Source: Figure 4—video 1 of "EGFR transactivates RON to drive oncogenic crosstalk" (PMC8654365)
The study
The authors use imaging, biochemistry and receptor mutants in human cell lines to ask whether and how EGFR and RON communicate at the plasma membrane.

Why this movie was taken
It is an example from two-colour single particle tracking of RON on live A431 cells (human squamous carcinoma) stably expressing HA-tagged RON, without added ligand. RON is labelled sparsely with a mixture of two quantum dots carrying monovalent anti-HA Fab fragments: QD605 (green, channel 2) and QD655 (magenta, channel 1). Both colours therefore report RON; green and magenta overlap appears pale or white. A coloured tail on a tracked dot shows its previous 10 localizations. One panel, a cropped field about 3.3 µm wide on the apical surface, axes in µm. Widefield imaging at 20 frames per second, 34–36 °C; the printed clock runs from 15.90 to 27.45 s. Brightness and contrast were enhanced for display.

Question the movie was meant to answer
How do individual RON receptors labelled in the two colours move relative to each other over time?

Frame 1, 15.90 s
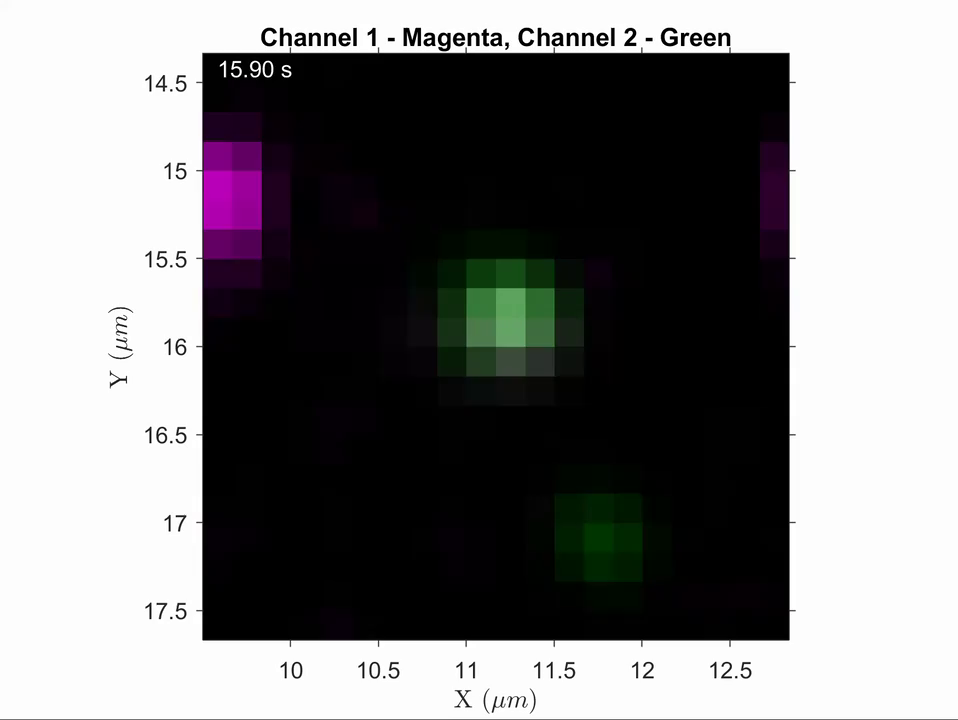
RON is a receptor tyrosine kinase of the MET family. Single RON molecules are being followed here in the apical plasma membrane of a living A431 cell, which also carries abundant EGFR. From other work, the ligand MSP promotes RON pairing, which lets the kinase domains phosphorylate each other, and RON at high density can also dimerize without ligand (PMC3405059). No ligand was added, so this movie probes the receptor's resting behaviour. Each monovalent Fab should bind one HA tag without cross-linking receptors, and the sparse labelling leaves most RON unseen.

At this moment, a QD605-RON and a QD655-RON lie so close that their signals largely overlap in the centre of the field, with the QD655 contribution shifted slightly to one side. The dimmer QD605-RON, more than 1 µm away, shows no comparable QD655 signal, which argues against simple spectral bleed-through. Another QD655-labelled receptor sits apart at one edge of the field; the faint signal at the same height on the opposite edge is probably its image-filtering copy rather than a further receptor.

The overlapping pair could be a dimer, members of a larger cluster, or two receptors sharing a small membrane domain or passing by chance; diffraction blurs separations of about 0.2–0.3 µm, so one frame cannot decide. Sustained, correlated movement would favour a physical complex or shared confinement, whereas rapid, independent separation would favour a chance encounter.

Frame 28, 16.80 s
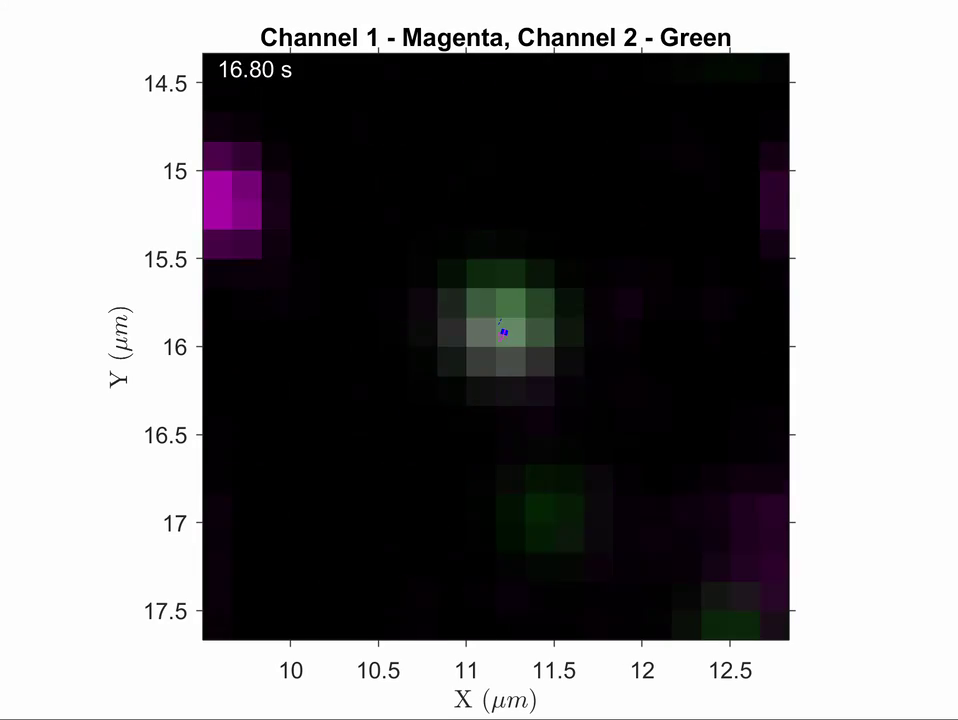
The two central RON receptors stay together for the whole 0.9 s and hardly travel: their localizations remain within roughly 0.1 µm and lie only about 0.05 µm apart. The separately moving QD605-RON nearby shifts about a quarter of a micrometre in 0.15 s and ends nearly 0.4 µm from its starting place, so a chance encounter between two receptors this mobile should already have broken up. The pair's persistence therefore favours a complex or shared confinement.

The QD655 signal falls to a fraction of its strength at 16.15–16.20 s and is back in the same place by 16.25 s, most likely quantum dot blinking rather than a receptor leaving and returning. QD605 stays bright while QD655 drops, strengthening the case for two labelled receptors.

Slow movement is not unique to the pair: the QD655-RON at one edge is also nearly stationary. Cytoskeletal corrals, clathrin structures or larger clusters could hold RON this way. At the far corner another QD605-RON appears from about 16.3 s and a diffuse QD655 signal follows; these could be receptors arriving, the QD655 one perhaps moving fast, or dots switching on.

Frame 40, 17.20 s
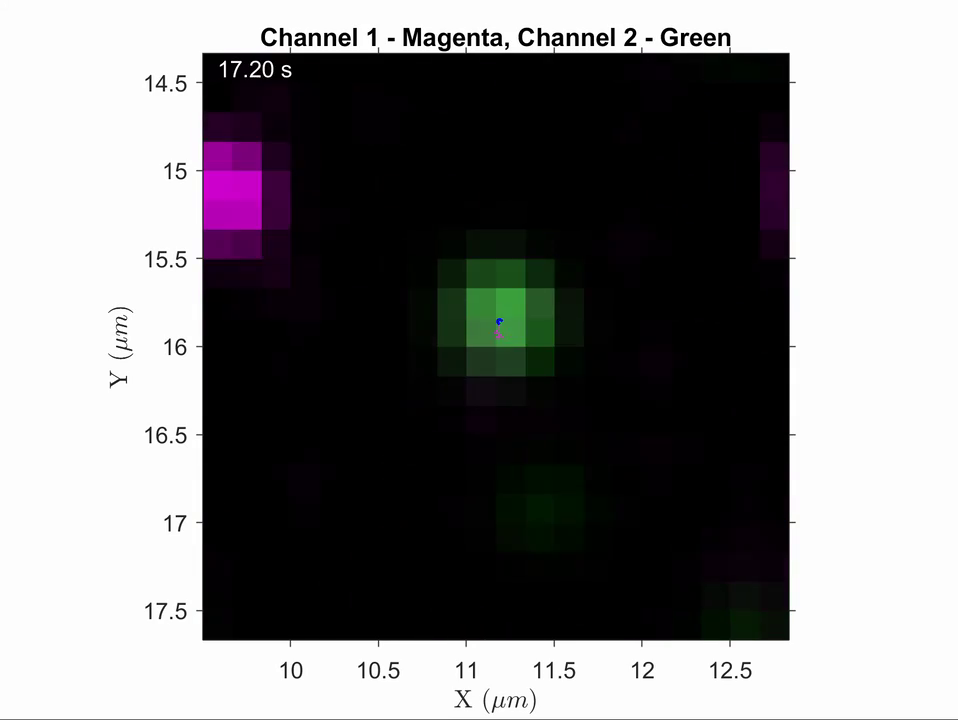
The two central RON receptors remain together, extending their association to about 1.3 s. Their positions wander by less than 0.1 µm and stay only about 0.05 µm apart, which fits a lasting complex or a shared small confinement zone. The balance between QD655 and QD605 swings back and forth, and QD655 is weak at 17.20 s. With no QD655-labelled receptor moving away, this looks like quantum dot flicker rather than the pair separating. The small offset could reflect localization or channel-alignment error as well as true spacing, so direct contact remains unproven.

The neighbouring QD605-RON dims and recovers repeatedly and now shifts only about 0.1–0.2 µm, so it has slowed after travelling some 0.4 µm in the first second. RON evidently alternates between faster and more confined movement, and the pair has stayed in the slow mode throughout. The diffuse QD655 signal at the far corner fades away, probably through a fast receptor leaving or its dot blinking. The edge QD655-RON stays put, so slow movement alone cannot identify a dimer.

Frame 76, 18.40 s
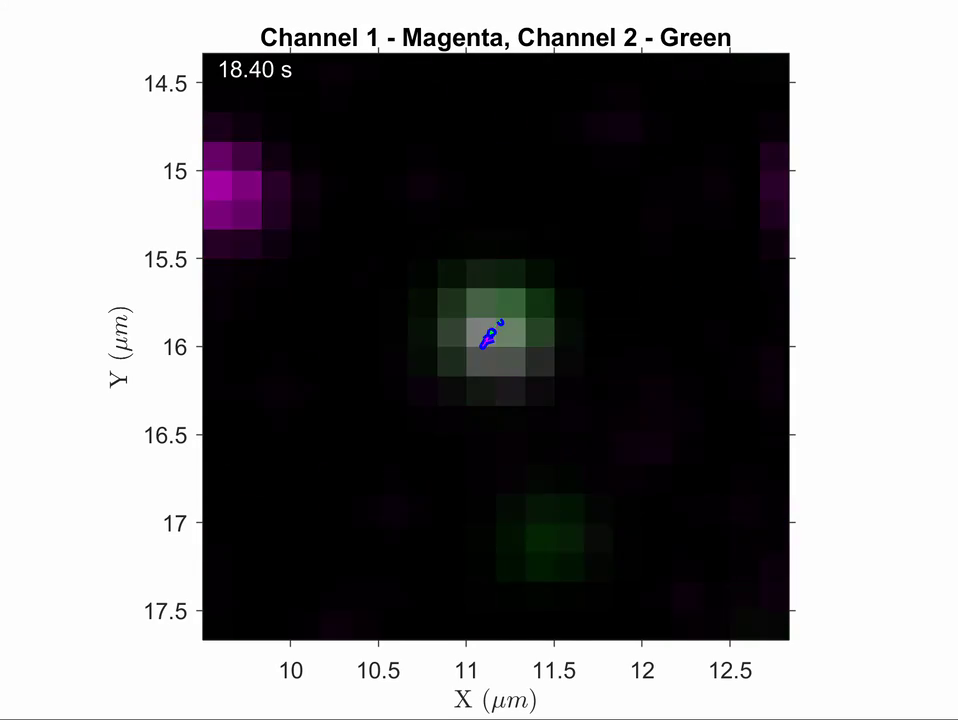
The central RON pair is still together after 2.5 s and now makes a small step as a unit. Between 17.85 and 18.00 s QD605-RON shifts about 0.07 µm roughly toward the neighbouring QD605-RON, and QD655-RON, once visible again, lies displaced by about the same amount in the same direction. Both then hold the new position through 18.40 s, so the step is more than frame-to-frame jitter. The edge QD655-RON makes no matching shift, so stage drift or whole-cell movement is an unlikely cause. This is a first sign of correlated motion, as expected if the receptors are bound to each other, though a shared membrane domain or cluster that itself moves would look the same.

QD655-RON goes dark at 17.80–17.90 s and reappears with its partner by about 18.00 s, again most simply explained by blinking.

The neighbouring QD605-RON meanwhile jitters back and forth by about 0.2 µm without joining the pair, suggesting local confinement rather than free diffusion. A QD605-RON at the far corner disappears after 17.60 s, either by leaving or by blinking.

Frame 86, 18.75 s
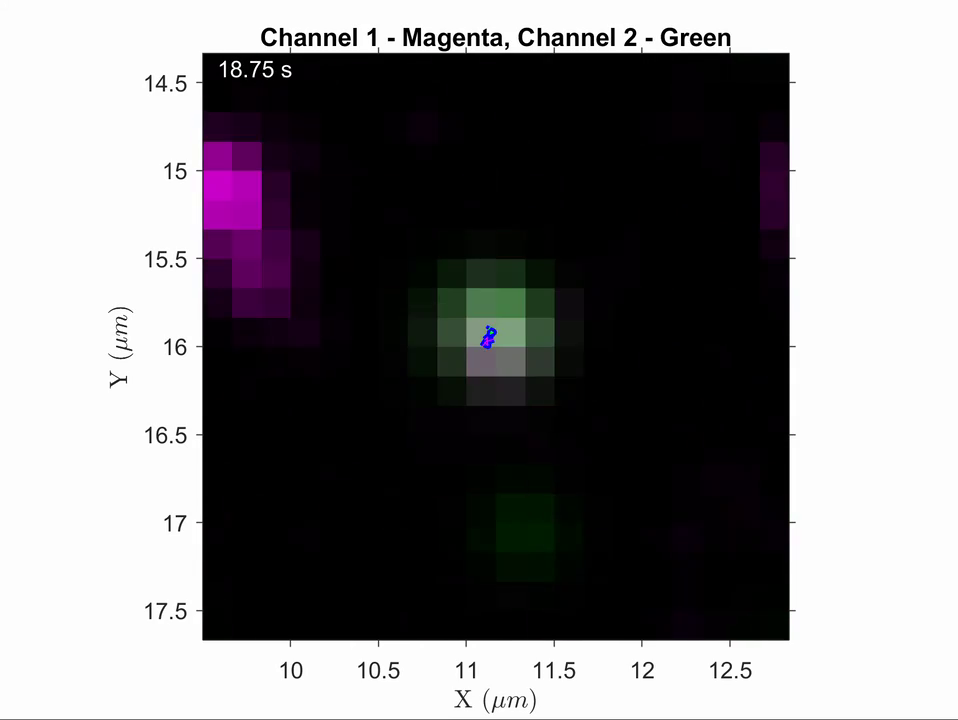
The two central RON receptors remain together, now for about 2.85 s, at the site they stepped to around 18 s. Neither returns to the earlier position, so that shared step was a real displacement of both receptors rather than jitter. Since then they have stayed within roughly 0.1 µm, with the same small offset of about 0.05 µm between QD605 and QD655. Two receptors that step together and then settle together are more easily explained by a physical link, or by a common cluster that moves, than by independent wandering in one fixed corral. QD655 nearly vanishes at 18.55 s and returns in place by 18.60–18.65 s, again best explained by blinking.

The new event is at the edge, where a second, dimmer QD655-RON appears by 18.65 s about half a micrometre from the nearly stationary one, and is still there at 18.75 s. It could have diffused in or its dot could have switched on. This may be the start of an encounter or just a passing receptor, and because both carry QD655, they will be hard to resolve if they merge.

The neighbouring QD605-RON still jitters by 0.1–0.2 µm and does not approach the pair.

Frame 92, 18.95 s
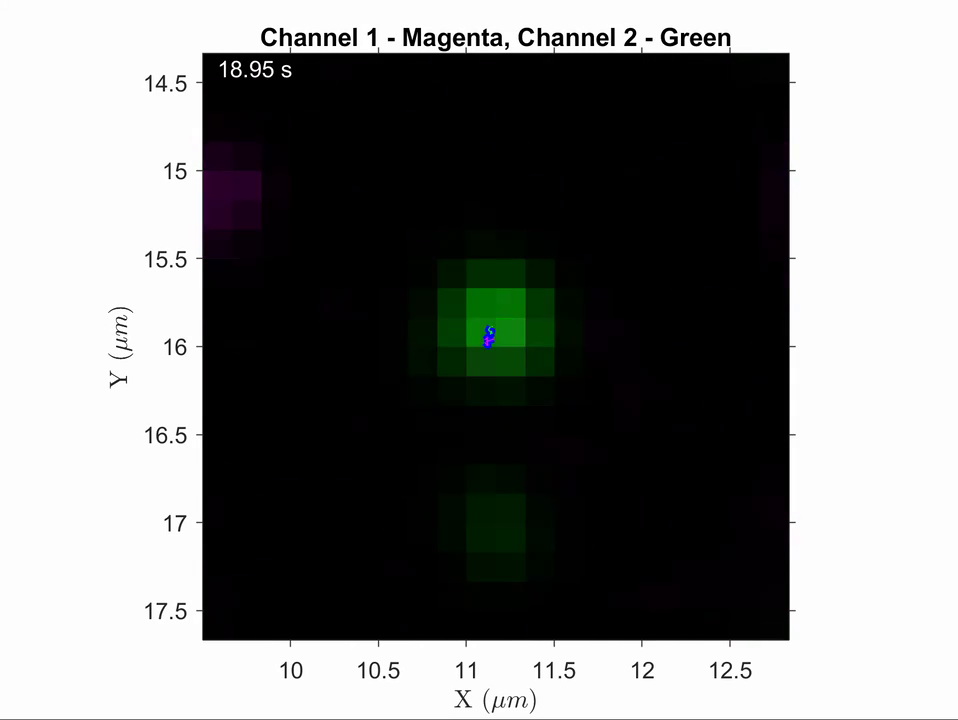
The central pair has probably not separated, but for the moment only one of its two RON receptors can be seen. Both are detectable at 18.80 s, about 2.9 s into the association. QD655 is then lost by 18.85 s and stays dark, while QD605-RON holds its position. At 18.85 and 18.90 s the edge QD655-RONs are still bright and no new QD655 signal appears nearby, so blinking remains likelier than a sudden escape. Only QD655's return at this spot would confirm it.

The second edge receptor stays roughly 0.4–0.5 µm from its slow neighbour through 18.90 s, so no encounter is visible. At 18.95 s the slow edge receptor itself dims to about a fifth of its strength without moving, most simply another blink, and the second is lost with it.

The neighbouring QD605-RON almost vanishes, then returns by 18.95 s 0.1–0.2 µm sideways, still more than 1 µm from the pair, consistent with blinking plus continued local wandering.

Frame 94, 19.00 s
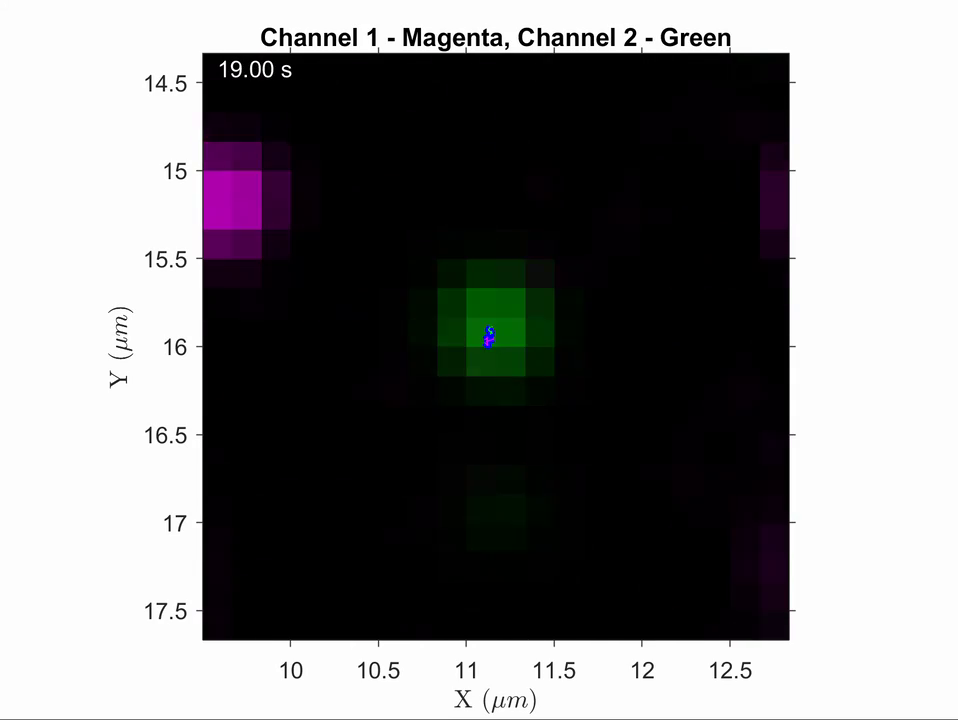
The central QD605-RON stays in place, but its QD655-labelled partner remains unseen, about 0.15 s after it went dark. The edge QD655-RON is bright again in its old position, so its dip at 18.95 s lasted a single time point, as a blinking dot would do, and QD655 detection is working normally while the partner is absent. No QD655 signal lies within about 1 µm of the pair's site to suggest an escaping receptor, so a blink of that single dot is still the best reading, though separation is not excluded. The tail at the centre records earlier localizations and does not show that both receptors are present now.

The second QD655-RON is no longer distinguishable beside its slow neighbour; it may have left, gone dark or merged with it. The neighbouring QD605-RON fades almost to background without approaching the pair, in keeping with its earlier blinking.

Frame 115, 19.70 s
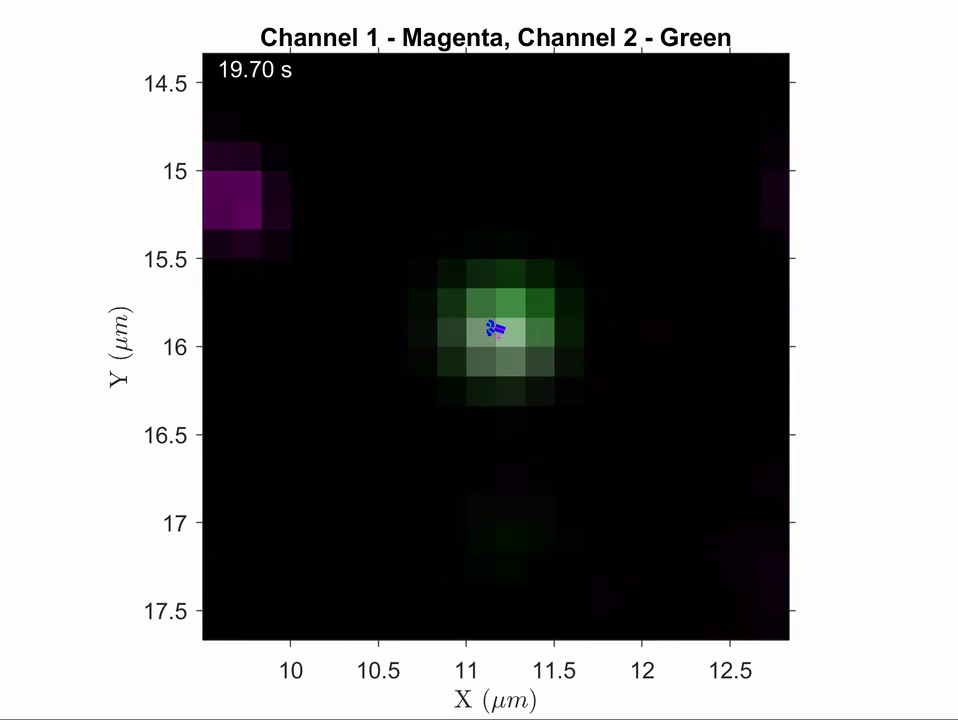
The central RON pair is visible again. QD655-RON stays dark until 19.10 s, then shines clearly over its QD605 partner at 19.15 s, after about 0.3 s unseen; it dims once more at 19.25–19.30 s and recovers by 19.35 s. Each return falls within about 0.05 µm of QD605-RON, with no QD655-labelled receptor seen approaching, which is the test I was waiting for and favours blinking over separation. A fast exchange for another labelled RON is less likely but not excluded. If it is the same receptor, the association has now lasted about 3.8 s.

After the return, both receptors shift together: between about 19.4 and 19.6 s each moves by roughly 0.05 µm in the same direction, keeping its spacing from the other. The distance is small but the match is again what linked receptors would show. A stable complex or a larger cluster that moves as one would do this; two receptors wandering independently in a common trap would not.

The edge QD655-RON dims but keeps its place. The neighbouring QD605-RON is faint and wanders only about 0.1–0.2 µm, remaining about 1 µm from the pair.

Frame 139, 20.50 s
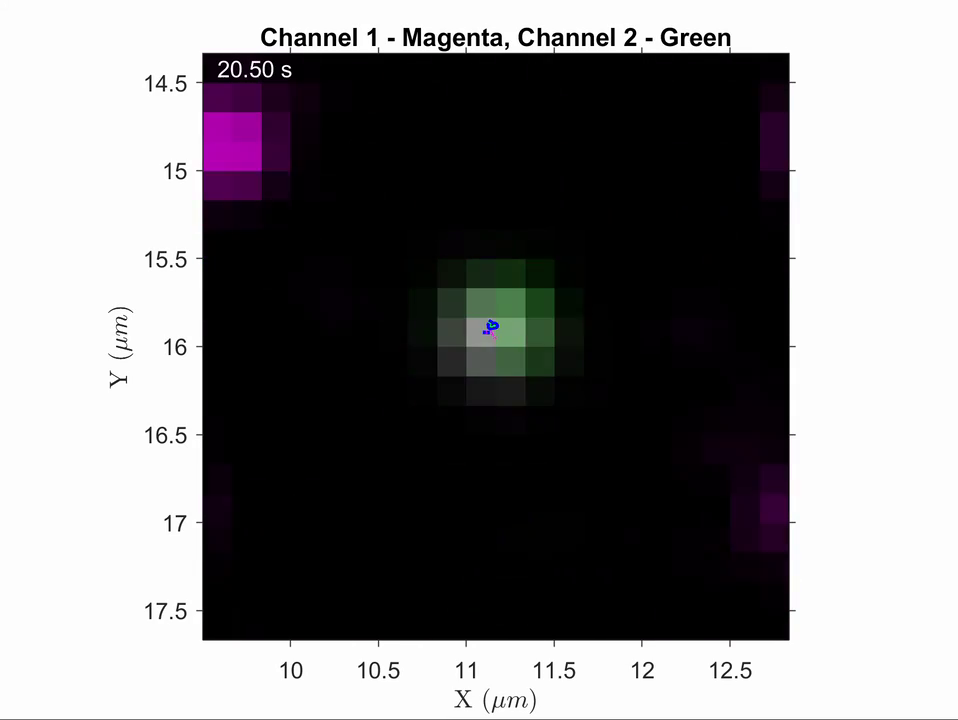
The two central RON receptors remain together, bringing the apparent association to about 4.6 s if the same QD655-RON returned after the earlier dark periods. Both labels stay detectable throughout and their relative brightness fluctuates. They go nowhere far, staying within roughly 0.1 µm, but their small movements match: over 0.2 s intervals the displacements of QD605-RON and QD655-RON have been correlated so far (about 0.6–0.75 along the two axes), and their spacing stays near 0.05 µm. That points to linked receptors held at a slow site rather than two receptors exploring it separately.

The edge QD655-RON, until now almost fixed, goes dark at 20.25–20.30 s, recovers in place by 20.35 s, then moves about 0.3 µm by 20.50 s, passing through intermediate positions at 20.40 and 20.45 s. It looks like a receptor escaping a local trap; a swap with another labelled RON, perhaps the one seen beside it earlier, is less likely given the continuous path. The central pair does not follow, so the whole field is not drifting.

The neighbouring QD605-RON flickers faintly, then is lost without approaching the pair.

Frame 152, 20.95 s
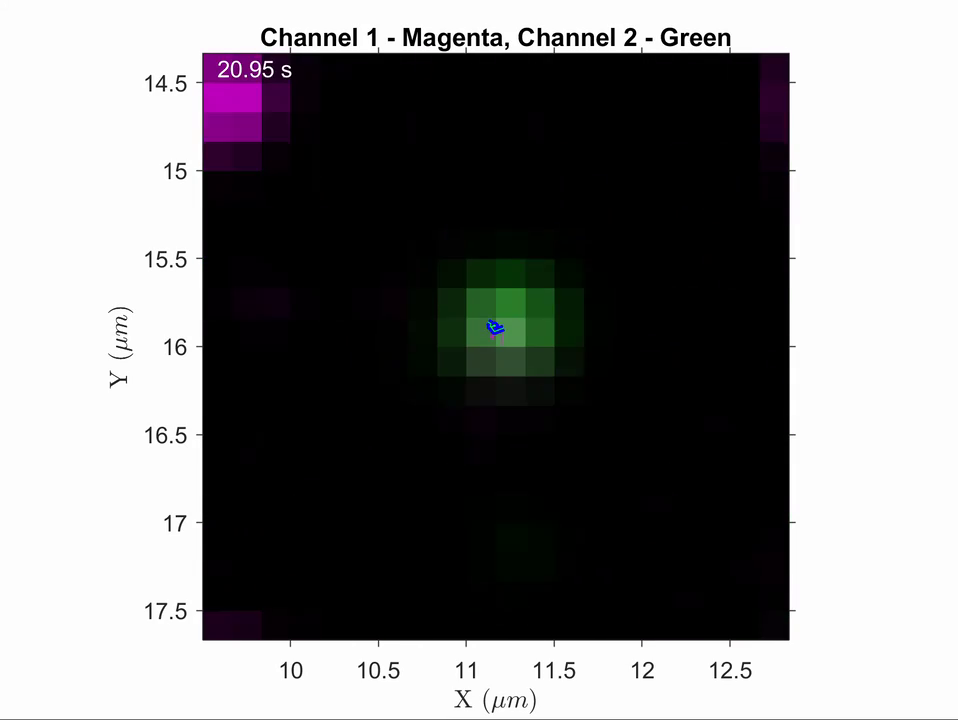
The two central RON receptors stay together for about 5 s in all, if the same QD655-RON returned after its dark spells. Their positions remain within about 0.1 µm and about 0.05 µm apart, and their small displacements continue to match. QD655 weakens at 20.95 s without vanishing. A faint QD655-RON more than 1 µm away, visible at 20.80–20.85 s, appeared while the pair's QD655 was strong, so it is not an escaping partner.

The edge QD655-RON pauses at its new place, about 0.3 µm from the old one, from 20.50 to 20.80 s while its brightness flickers, then moves on by about 0.3 µm by 20.95 s. Two quick moves separated by a pause resemble a receptor hopping between neighbouring traps, so its confinement is looser than the pair's. Because this receptor travels while the pair does not, neither its movement nor the pair's matched displacements come from the stage or the whole cell. A very faint QD605 signal reappears near the neighbouring receptor's old site.

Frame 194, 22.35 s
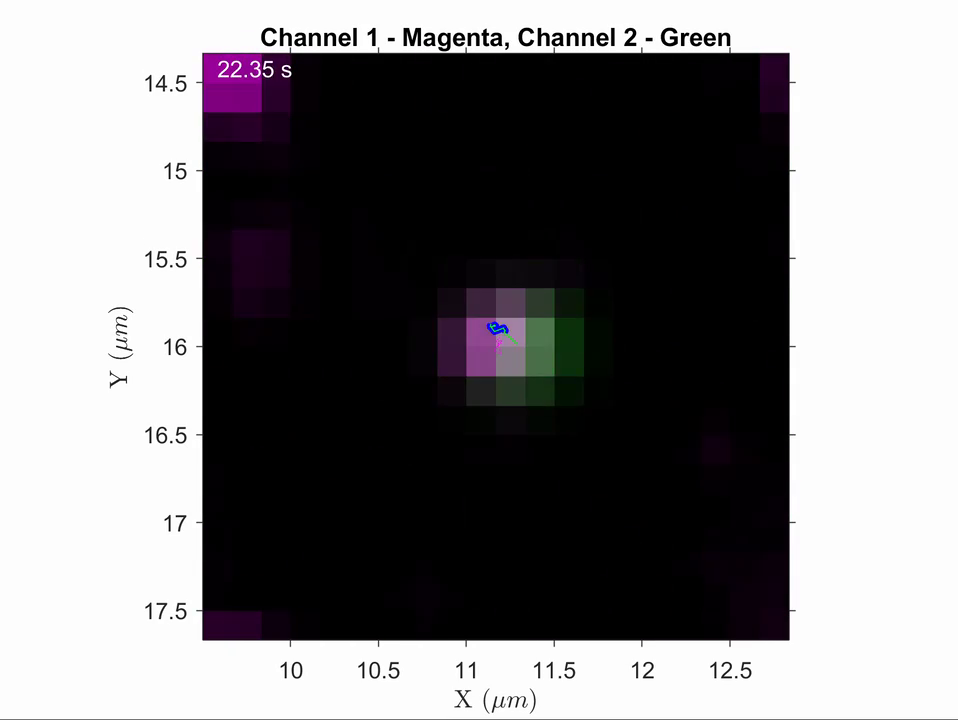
The two central RON receptors begin to come apart after about 6.2 s of tight, shared movement. Through 22.05 s they stay about 0.05 µm apart with a constant small offset, close to what localization error and channel alignment alone would give, and their displacements are correlated (about 0.6–0.7 over 0.2 s), as for receptors in one complex or one moving cluster. From 22.10 s the spacing doubles to about 0.11 µm as QD605-RON steps 0.06–0.1 µm away while QD655-RON stays, so the signals lie diagonally offset at 22.10 s and side by side at 22.35 s. Fixed channel misalignment cannot explain a spacing that grows and changes direction. The overlay's distinct marking of the shared track also stops gaining new positions at about this time. This is the start of loosening, though both receptors remain close enough to re-pair.

The edge QD655-RON dims by 21.40 s and is bright again near its latest place by 22.10 s, through blinking or a brief excursion beyond the crop. The neighbouring QD605-RON reappears faintly around 21.65 s, shifts by up to about 0.2 µm, then is lost again without approaching the pair.

